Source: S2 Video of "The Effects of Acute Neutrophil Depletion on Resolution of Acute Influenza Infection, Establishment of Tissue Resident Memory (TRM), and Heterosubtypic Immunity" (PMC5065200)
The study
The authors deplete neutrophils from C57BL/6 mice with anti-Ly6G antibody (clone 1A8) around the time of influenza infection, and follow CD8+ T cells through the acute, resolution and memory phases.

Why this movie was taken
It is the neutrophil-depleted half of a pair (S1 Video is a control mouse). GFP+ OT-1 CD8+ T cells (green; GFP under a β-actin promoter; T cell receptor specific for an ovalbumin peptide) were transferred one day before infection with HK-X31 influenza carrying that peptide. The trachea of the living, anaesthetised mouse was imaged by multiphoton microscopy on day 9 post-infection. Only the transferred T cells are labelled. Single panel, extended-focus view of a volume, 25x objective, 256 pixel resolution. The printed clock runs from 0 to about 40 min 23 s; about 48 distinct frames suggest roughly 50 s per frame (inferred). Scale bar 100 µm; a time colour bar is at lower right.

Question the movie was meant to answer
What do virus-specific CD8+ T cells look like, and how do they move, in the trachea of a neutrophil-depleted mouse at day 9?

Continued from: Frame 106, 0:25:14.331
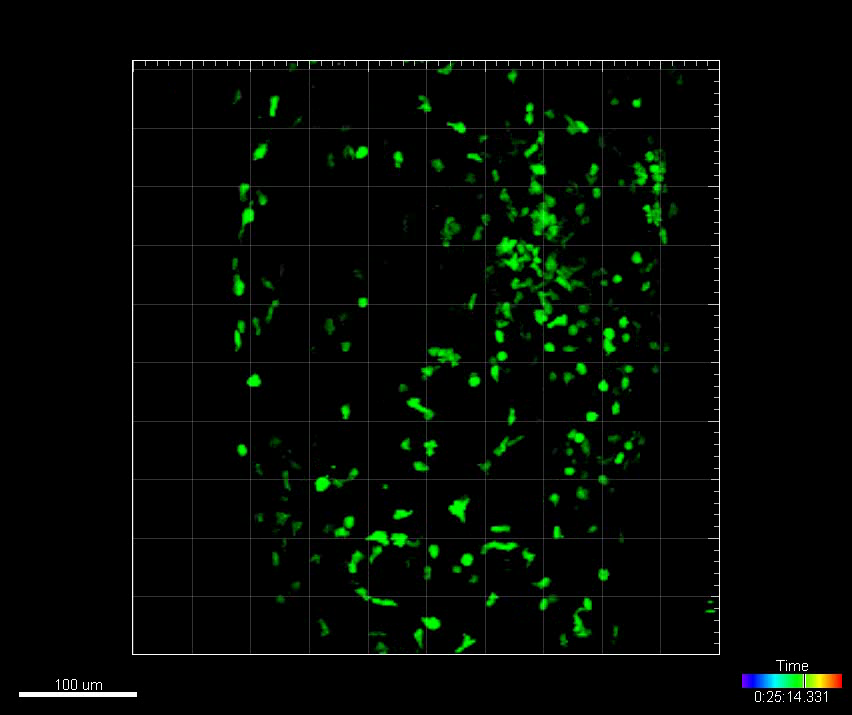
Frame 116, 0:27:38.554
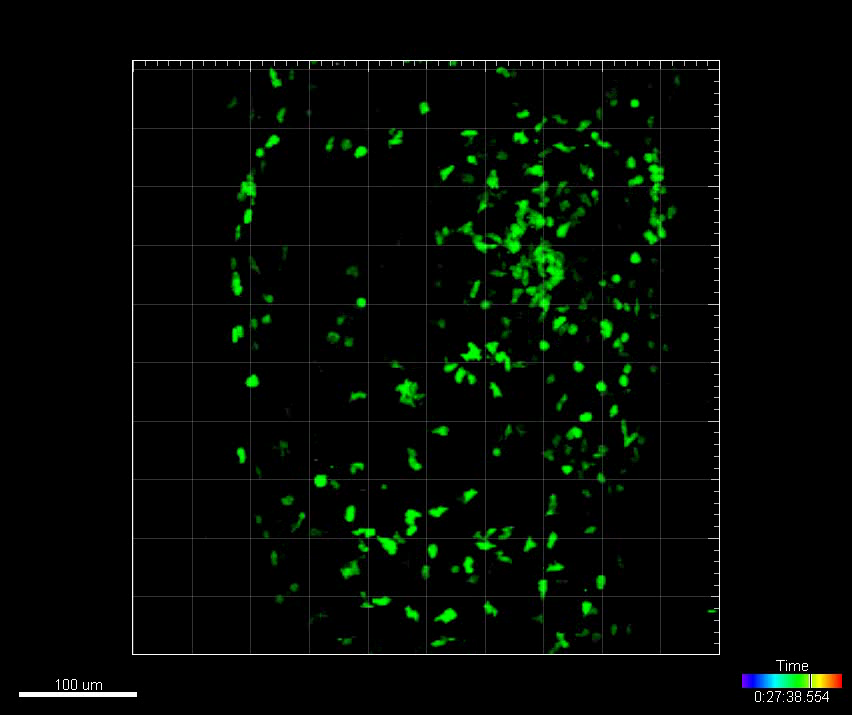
The CD8+ T cells keep gathering and separating, and one new cluster forms as an older one comes apart. Below the sparse centre, two bodies appear beside a long profile within 72 s. By 2.4 minutes the group has drawn into one many-lobed cluster about 25 µm across, probably three or so cells in contact. A shared target or local chemokine could hold them, but earlier clusters were brief. Farther down, the compact lobed body splits within 72 s into two bodies that end nearly 30 µm apart, supporting my view that two cells had met.

Just below the crowd, a lobed group appears to shift about 20 µm toward it (roughly 8 µm/min) and joins other cells. The crowd's inner clump opens into a chain while cells pack more tightly lower down, so this looks like reshuffling rather than departure.

A cell at the upper end of the file travels about 20 µm along it. The upper isolated file cell and the round central cell have held beyond 27 minutes, while the lower one stretches to about 14 µm and shifts about 4 µm along the file.

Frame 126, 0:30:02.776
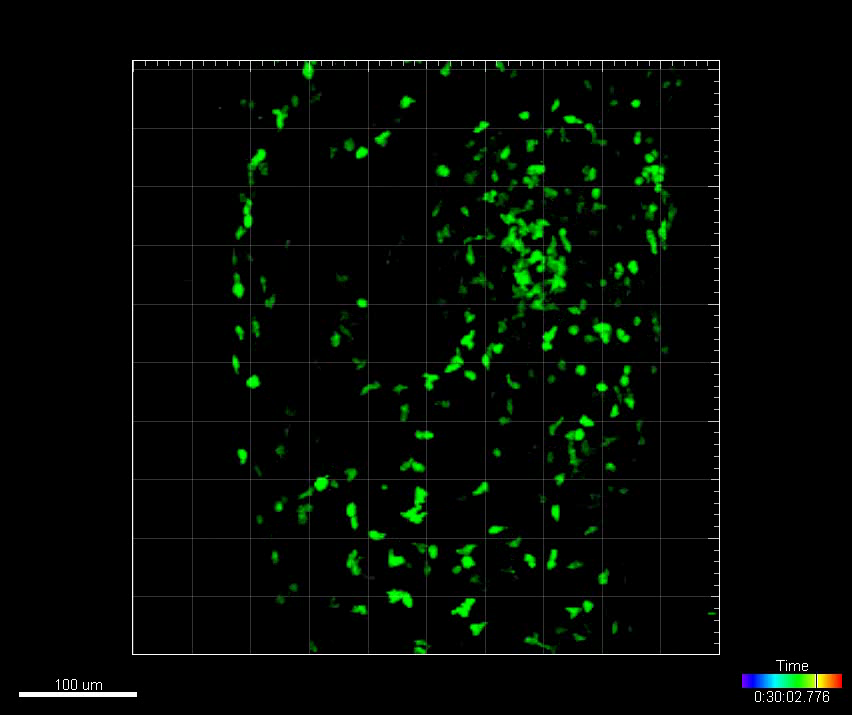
The CD8+ T cells keep forming and dropping contacts, and the many-lobed cluster below the sparse centre proves brief. Within 72 s it opens into about three bodies, which then spread over roughly 35–40 µm, the brightest advancing toward the crowd. This supports several cells having met and weakens my suggestion that a shared target was holding them.

Farther down, a lobed cell and its neighbour join and then stretch into a profile about 30 µm long. At the lower edge, two cells nearly 30 µm apart close in and touch. Beside them, two others crawl about 16–19 µm in roughly opposite directions (7–8 µm/min), so no single cue steers this area.

In the file, one body leaves a neighbour and crawls about 25 µm (roughly 10 µm/min) toward an isolated round cell. That upper isolated cell and the round central cell have now held for 30 minutes, so long arrest persists beside fast searching. The lower isolated cell rocks about 5 µm along the file and back. The crowd opens into smaller chains without dispersing.

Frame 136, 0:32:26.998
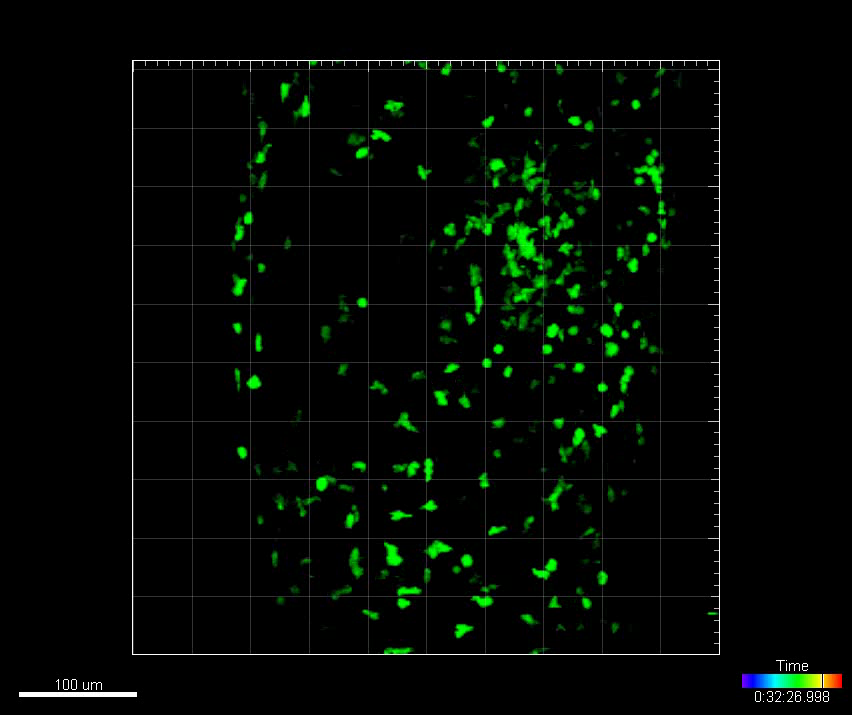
The CD8+ T cells search in both directions along the same stretch of tissue. At the upper end of the marginal file, one cell comes in from beyond the imaged edge and crawls about 25 µm down (roughly 10 µm/min) while its neighbour passes the opposite way for about 22 µm (roughly 9 µm/min). They pass about 15–20 µm apart, so they follow neighbouring lanes rather than one track. This fits two-way traffic along a shared zone, perhaps a fibre or vessel edge, without a one-way cue.

Below the sparse centre, a lobed mass opens into three bodies, the outermost nearly 45 µm apart, so it was another brief meeting. Below the crowd, several cells line up for about 65–70 µm, then break apart within 72 s.

At the crowd's lower end, two elongated neighbours round up almost in place, as if retracting protrusions; antigen recognition or a simple pause could explain this. The upper isolated file cell and the round central cell have held beyond 32 minutes, the lower file cell stays on its short beat, and the crowd reshuffles without dispersing.

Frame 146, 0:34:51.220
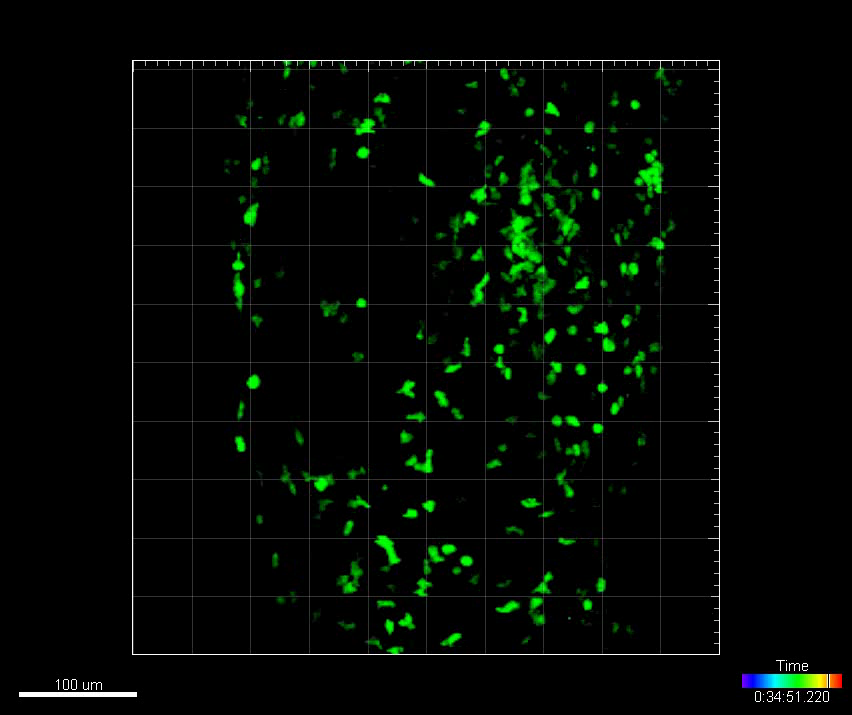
The CD8+ T cells in the marginal file converge from both directions. The lower isolated cell stretches to about 15 µm and creeps about 7 µm up the file, but this brings it back to where it sat in the first minutes. It has rocked over a range of about 13 µm since about 15 minutes, as if tethered, so this is not a long-arrested cell breaking free. The other isolated cell and the round central cell hold near 35 minutes, so tissue drift is unlikely. Toward the lower cell, a thin cell crawls about 26 µm (roughly 11 µm/min), passing the upper isolated cell without stopping.

Higher in the file, one cell travels about 28 µm down and another appears to travel about 20 µm up, both ending against a stationary neighbour in a nearly 50 µm strand. This strengthens the two-way path idea, though a shared target could also draw them together.

Near the lower edge, a lobed body opens into two, and a compact profile stretches to about 27 µm. The crowd briefly opens around a small gap, then closes again without dispersing.

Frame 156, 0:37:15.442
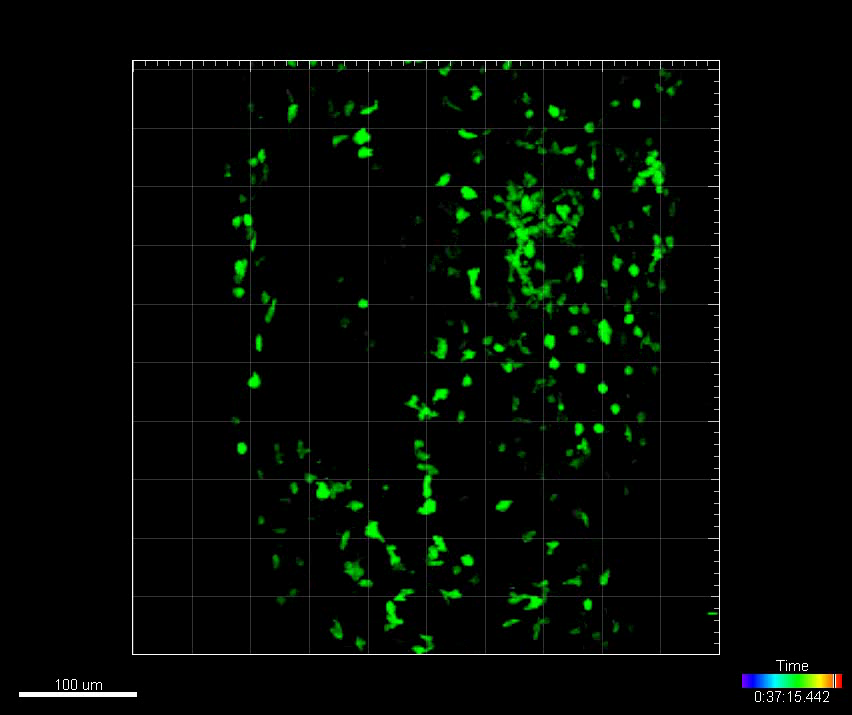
The CD8+ T cells keep regrouping through brief contacts, and some now collect around a cell that has not moved. Between the lower end of the file and the lower edge, a bright round cell has kept its place since the first frame, within about 2 µm. Fainter, elongated cells reach it from several sides, touch it and reach past it, and the area occupied by neighbours within about 30 µm rises by roughly three quarters. A shared target or a local signal could draw them, or chance in a busy area.

In the file, the lower isolated cell rounds up after shifting only about 3 µm, within its usual short beat. The thin cell approaching it fades, perhaps moving in depth. The other isolated cell and the round central cell have now held beyond 37 minutes. Higher in the file, the strand opens a gap, while another cell appears to crawl about 19 µm toward the upper isolated cell (roughly 8 µm/min).

Below the sparse centre, an angular pair first compacts, then stretches to reach a cell below, making a chain about 60 µm long. Just above, three bodies gather into a branched cluster. A shared fibre or local chemokine could align them, but chance remains possible.

Near the lower edge, a long profile separates into two bodies, so it was probably two cells. The crowd opens into a looser mesh without dispersing.

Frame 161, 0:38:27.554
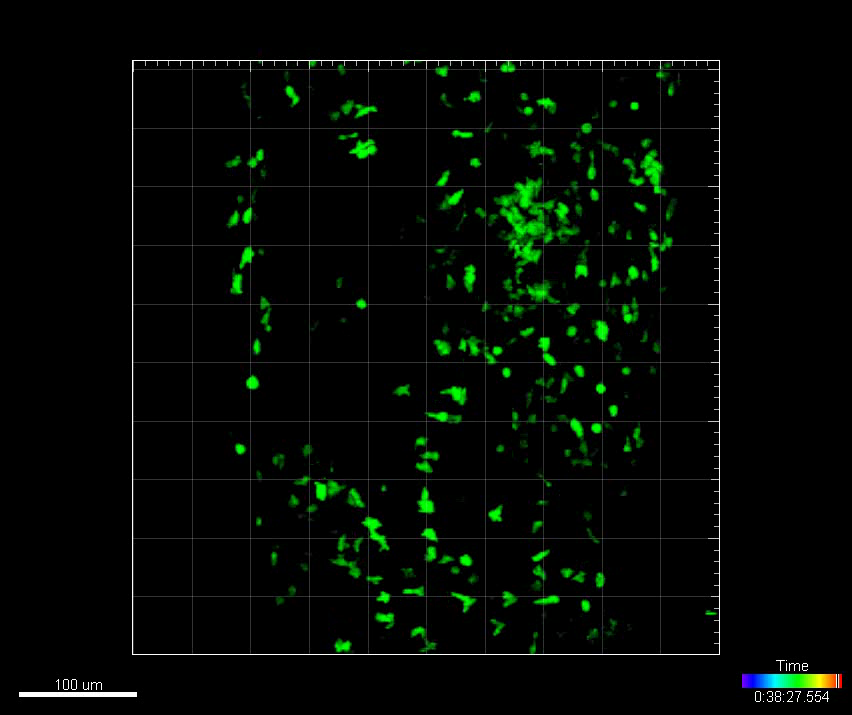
The CD8+ T cells below the sparse centre let go of one another again, as their latest meetings break up within 72 s. The branched cluster opens into three bodies, the outermost now about 45 µm apart, after shifts of roughly 13–16 µm in differing directions. The 60 µm chain beneath it also splits, leaving a gap of about 15 µm. This weakens my idea that a fibre or chemokine was aligning those cells. Several profiles have jagged sideways edges, so brief tissue motion may exaggerate their stretching.

Above the sparse region, a round cell that has kept its place since the first frame is now engulfed by at least one neighbour, and the two form one lobed mass. Near the lower edge, a branched mass resolves into two bodies about 35 µm apart. A nearby cell becomes Y-shaped, with a thin tail and forked end, perhaps competing actin-driven fronts.

In the file, the cell that was approaching the upper isolated cell stalls about 30 µm short. Both isolated cells and the round central cell keep their places at 38 minutes. The main crowd packs into a denser clump, while a gap separates a small group at its lower end; a depth shift could contribute.

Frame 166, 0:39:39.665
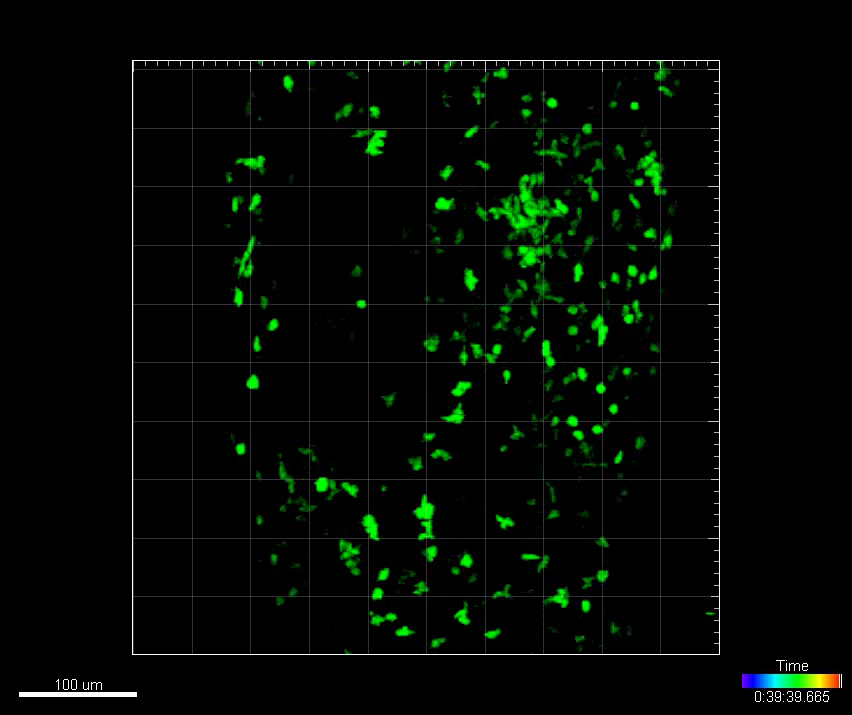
The CD8+ T cells keep searching along divergent paths, and the trio below the sparse centre spreads farther after its meeting. One member crawls about 14 µm toward the marginal file (roughly 11 µm/min), while the other two shift about 8–10 µm toward the crowd, leaving the outermost over 60 µm apart. Their contact therefore left them neither arrested nor on a common course. Just beneath, two bodies close a gap and rejoin into a profile about 35 µm long, so neighbours can re-pair within a minute.

Above the sparse region, the lobed mass shifts about 10 µm, and the spot its round cell had occupied since the first frame is largely vacated. That long arrest has probably ended in contact with a neighbour, though the cells in the mass cannot be told apart.

In the file, a compact cell stretches into a thin profile about 30 µm long, or perhaps lies alongside a neighbour, as if squeezing along a narrow path. The cell that stalled short of the upper isolated cell still waits there, and both isolated cells and the round central cell keep their places beyond 39 minutes.

The Y-shaped cell appears to become compact, probably withdrawing its forked fronts. The crowd opens into a branching mesh and its lower group fades, perhaps partly through depth.

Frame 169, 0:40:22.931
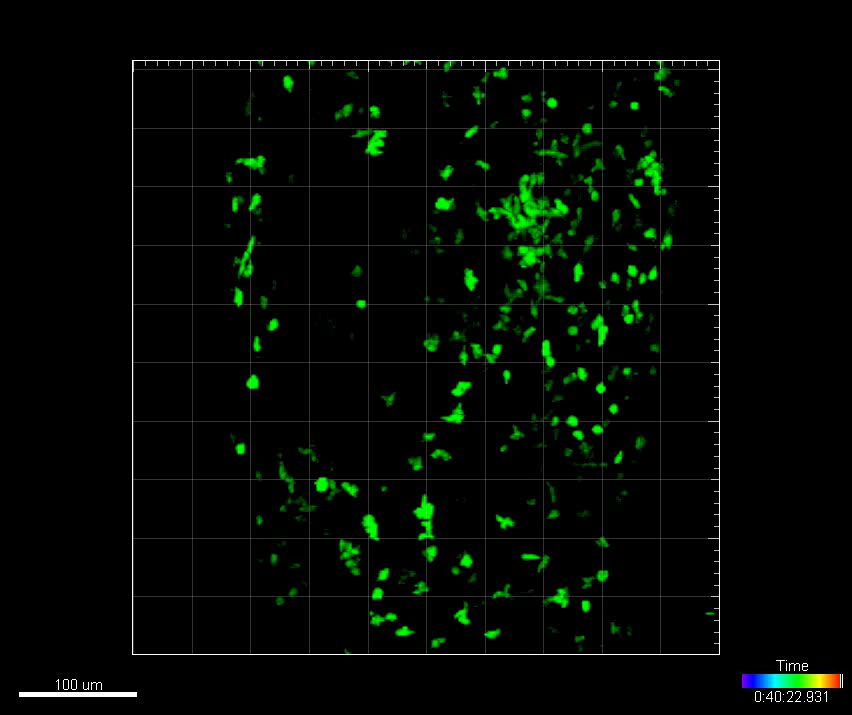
The CD8+ T cells show no new behaviour here, because no new view of them has arrived. Every cell, including those crawling at 7–11 µm/min a minute earlier, keeps the same position, outline and brightness for 43 s, whereas active cells should have moved roughly 5–8 µm. The tissue was refreshed once every 72 s throughout the movie while the clock ticked on between volumes, so this frame still shows the 39:39 volume, not a sudden tissue-wide arrest. It therefore cannot extend the hold times of the upper isolated file cell or the round central cell past 39 minutes.

Over the recorded period, the virus-specific cells in this neutrophil-depleted trachea searched individually and reversibly, with brief contacts, beside a minority of long-arrested cells and a crowd that reshuffled without clearly dispersing. Neutrophil help is thus probably not essential for day 9 motility, assuming depletion still held, but any change in speed, directionality or number needs the control mouse.

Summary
Effector CD8+ T cells in an infected airway search by amoeboid crawling. Actin pushes the front, myosin pulls in the rear, and receptor engagement or strong adhesion can stop them. At 0:00 the OT-1 cells already occupied the tracheal wall: a dense crowd, scattered individuals and a marginal file. By 2:24 many were crawling while neighbours held still. The runs followed by eye reached about 7–11 µm/min, but these were the fast ones: automatic linking gives a typical step near 3 µm/min, with no steady rise or fall over the movie. A shared run at 8:24 faded by 10:48, and a later one at 22:50 gave way to a probable reversal by 25:14. Contacts repeatedly formed and dissolved within minutes (15:37, 20:25, 30:02, 38:27). At 32:26 cells passed both ways at the upper end of the file. Over a dozen spots stayed occupied from start to end. The lower isolated file cell instead rocked over about 13 µm from 15:37 on, as if tethered, and one long-arrested cell probably left its spot by 39:39 after neighbours touched it. The crowd reshuffled without clearly dispersing; the dimming of the upper wall around 13:13, mostly recovered by about 27 minutes, was probably a depth shift. Volumes were 72 s apart, so the final frame repeats the 39:39 volume.

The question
The movie largely answers it. The virus-specific cells are numerous and unevenly distributed, ranging from rounded, about 10 µm across, to elongated or lobed (0:00, 10:48, 22:50). They crawl individually, change shape and often turn, with only brief local alignment. Opposing tracks at 4:48 and 32:26 and stationary neighbours argue against drift. In mice with neutrophils, day 9 tracheal OT-1 cells were likewise very active without going far, with many rounded, arrested cells beside fast local migrants [PMC5028057]. Motility therefore persists after anti-Ly6G treatment. Against the S1 control, the same linking gave no sign of slowing: typical steps were about 2.4–2.9 µm/min here and 1.6–1.7 in S1, and still faster here at matched intervals of about 2.5 minutes. This is one mouse each, with projected tracks, so it does not show that depletion speeds cells or changes their number. Neutrophils, antigen and tissue structure are unlabelled, and identities are uncertain in the crowd.

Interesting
1. Long-arrested cells beside fast ones. The upper isolated file cell and the round central cell stayed within about 3 µm of their starting places to 39:39, as did several other round cells. S1 also has such cells, and more of them, so they do not need neutrophil loss. They may be engaging antigen, adhering as early resident cells, or failing. Virus was largely cleared from the trachea by day 9 in earlier work, and blocking the peptide–MHC complex sped cells up on day 7 [PMC5028057], so residual antigen is possible but unproven. I am confident of the arrest, not its cause. Test with calcium reporters, a viability dye, MHC class I or CD103/E-cadherin blockade, and memory-phase imaging.

2. Two-way traffic in the file (18:01, 20:25, 32:26, 34:51). Cells may follow a fibre or vessel edge without a one-way cue; CD8+ cells do lie close to tracheal vessels in other mice [PMC5028057]. Moderately sure; projection could align separate cells. Test with second-harmonic collagen imaging and vessel labelling.

3. A lasting crowd of moving cells, and late gatherings around two arrested cells (37:15, 38:27). Turnover within a stable region suggests local retention by antigen or chemokine. Moderately sure for the crowd, since depth shifts complicate it; the gatherings may be chance. Test with photoconversion, reporter virus, and CXCR3 or CXCR4 blockade.

